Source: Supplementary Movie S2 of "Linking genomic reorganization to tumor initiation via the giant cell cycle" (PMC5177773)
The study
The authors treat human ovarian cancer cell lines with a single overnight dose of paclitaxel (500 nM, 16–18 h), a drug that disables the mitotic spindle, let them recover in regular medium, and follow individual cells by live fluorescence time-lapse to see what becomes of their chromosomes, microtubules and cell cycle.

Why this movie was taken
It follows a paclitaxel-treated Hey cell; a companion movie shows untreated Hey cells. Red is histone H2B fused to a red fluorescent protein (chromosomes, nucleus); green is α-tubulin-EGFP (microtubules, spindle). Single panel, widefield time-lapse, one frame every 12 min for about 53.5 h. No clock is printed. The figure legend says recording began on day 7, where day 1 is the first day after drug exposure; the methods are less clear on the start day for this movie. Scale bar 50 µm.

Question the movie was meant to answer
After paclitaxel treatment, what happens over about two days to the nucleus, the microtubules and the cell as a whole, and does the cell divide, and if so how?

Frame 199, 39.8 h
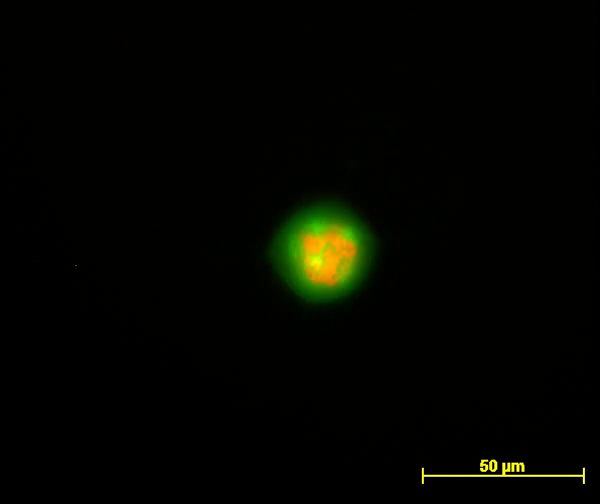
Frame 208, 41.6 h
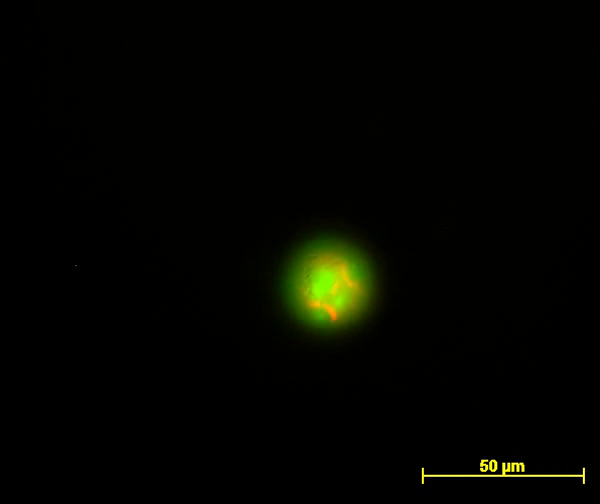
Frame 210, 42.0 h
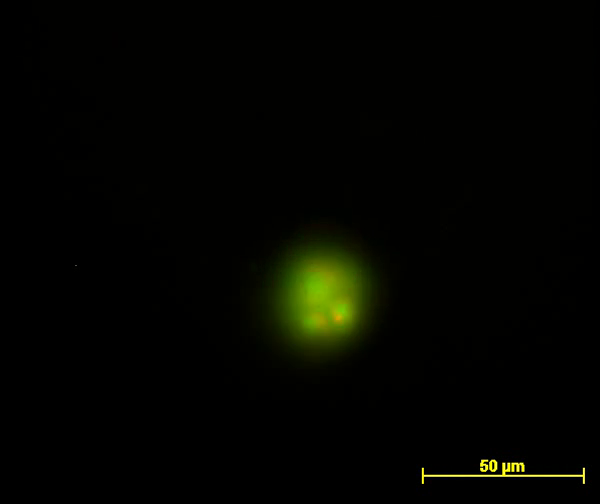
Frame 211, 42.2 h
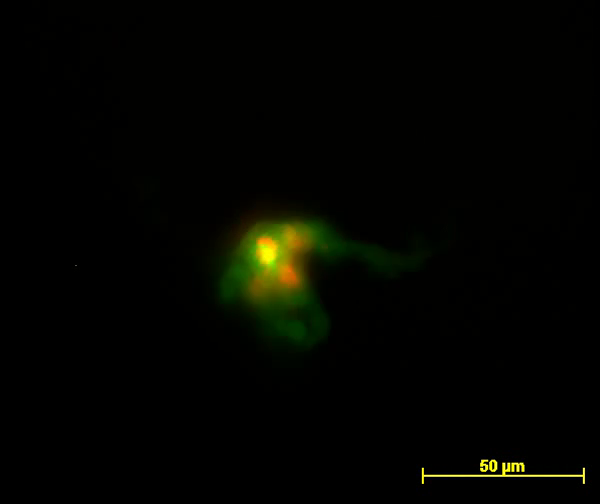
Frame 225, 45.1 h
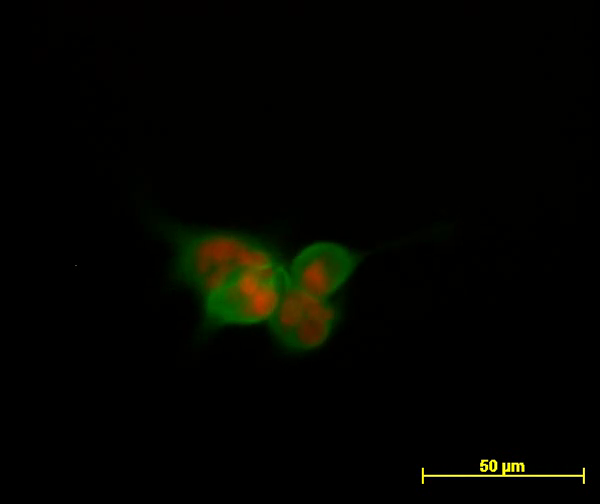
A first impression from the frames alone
Four apparent bodies become three cells, so daughter number seems to be reset after multipolar anaphase. Frames: clefts appear from about 43.2 h and four rimmed bodies at about 44.4-45.1 h. The rim between two of them is lost by about 46.5 h, leaving one cell with at least six nuclei. Knowledge: furrows lacking enough central-spindle or anillin support can regress, and daughters joined by a bridge can re-fuse. Inference: a multipolar survivor may rescue chromosome sets that would be lethal alone by re-pooling them into one large daughter, so pole count and daughter count are decoupled. The failing furrow lies within the most chromatin-rich lobe, so trapped chromatin may have blocked closure. Vertical overlap of two cells is the main alternative.

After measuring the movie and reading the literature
Fourth cell body rejoins its sister after division
In one drug-surviving ovarian cancer cell, division first makes four rounded bodies, but about two to three hours later the visible boundary between two of them disappears and they stay together as one cell with many nuclei, so three cells remain.

What is not tested comes first: there is no membrane, midbody or cytoplasmic-continuity marker, and only one multipolar division with visible outlines. Everything below is n = 1.

The movie follows a giant Hey cell that rounds up, separates its chromosomes in several directions at about 42.2 h and re-spreads. The source paper counts three daughters. The pixels say the route to three was indirect.

From about 43.6 to 45.8 h there are four bodies, each with its own tubulin outline and chromatin: two left, two right. The paper's own 43:36 panel shows four, although its legend says three. The ridge between the two left bodies stands up to 25% above its flanks at 45.0-45.2 h, weakens to 12-14% at 46.0-46.2 h, and has no consistent position from 46.4 h. Focus, saturation and repeated frames do not explain this. The left lobe's chromatin share stays near 62%, within the error of a hand-placed divider.

Did they merge? Three measurements urge caution. The right pair's boundary also became very faint, then opened at about 48 h as two cells. The contrast score was as low at 44.0-44.4 h, when the left boundary was plainly visible. Brightness equalisation came before the rim was lost. What favours merger is duration: for 7 h, through shape changes, no line or cleft reappears inside one outline with at least six nuclei. One of three boundaries was lost; the other two opened into gaps. I favour regression of an incompletely sealed furrow at about 75%, with fusion of finished sisters and persistent apposition as minority readings.

Cause is open. Blurred chromatin contours touch across one end of the furrow, which fits trapped chromatin but could be widefield haze. Rescue of otherwise lethal chromosome sets is untested: no comparison, 11 h of follow-up.

The kind of event is well known. With microtubule poisons, four-way divisions usually yield two or three daughters through partial cytokinesis failure, and daughters' DNA and death have been measured (PMC10602348). After asbestos fibres, three telophase cells became two (PMC4891019). Confined HeLa daughters re-fuse, with a corrective checkpoint suggested (PMC3382600). Untreated pairs in Movie S1 stay separate; no other opened movie could test a repeat.

In sum: a real event that the source paper's wording passes over, best read as late furrow regression, and one new case of a known behaviour. It cautions that the daughters counted at the end of this movie understate how many bodies first formed.

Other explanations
(1) Completed abscission, then true fusion of sisters: about 9%. For: separate-looking bodies for about 2 h. Against: they never moved apart and stayed joined at the strand. (2) Two cells tightly apposed or vertically overlapping to the end: about 11%. For: the right pair faded and then reopened within about 1 h, and the contrast score can be low with a boundary present. Against: 7 h without any line or cleft through shape changes, nuclei intermixed in one outline. (3) A lobed single cell whose 'rim' was a cortical or perinuclear microtubule bundle: about 4%. Against: each body has its own closed outline and chromatin, as the truly separate right bodies do. (4) Focus, bleaching or display artefact: about 1%.

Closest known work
Nearest: PMC10602348 (opened in passages): MCF10A-based time-lapse with microtubule poisons or Plk4 induction; multipolar anaphases often end in partial cytokinesis failure, four- or more-way divisions giving 2-3 daughters, fewer than 10% of divisions with four or more poles giving the full number; uneven chromatin goes with failure (tripolar cells); daughter DNA content and death measured. Same: fewer daughters than directions, and the proposed consequence is tested. Differs: cell line, dose, no giant cell. PMC4891019 (opened in passages): after chrysotile, RPE-1 multipolar telophase made three cells, two of which fused; regression in bridges after hours; cytokinesis proteins mislocalised. Same n to n-1 sequence; different trigger and cells. PMC3382600 (opened in passages): confined HeLa daughters sometimes 're-fuse', with a corrective checkpoint suggested, nearly the rescue idea. Differs: confinement. PMC13325660 (opened in passages): about 75% of one tripolar class polyploid, attributed to cytokinesis failure during or after division. PMC6721694 (opened in passages): heat stress, cytokinesis failure and cell fusion. PMC9957731 (opened in passages): PGCC multipolar endomitosis without cytokinesis. PMC2289843 opened in passages, not informative here. PMC8699595 and PMC5192180 not opened, openings only: chromatin in the bridge and abscission failure. Left as new: only that it is visible in one paclitaxel-recovered Hey giant cell that the source paper counts as a plain three-way split.

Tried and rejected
Cytoplasmic brightness equalisation as proof of mixing: rejected, ratio already near 1 at frame 226 with rim intact. Contrast score alone as proof of loss: rejected, equally low at 221-223 with a visible boundary. Rim fading alone as proof of merger: rejected, the right pair faded and reopened. Focus, saturation or repeated frames as the cause: not supported. Entry or loss of another cell: not supported, chromatin share steady within divider error. Chromatin bridge: only blurred contour contact, left open. Pole counting: not resolvable. Repeat: no suitable multipolar tubulin division in the five other movies opened.

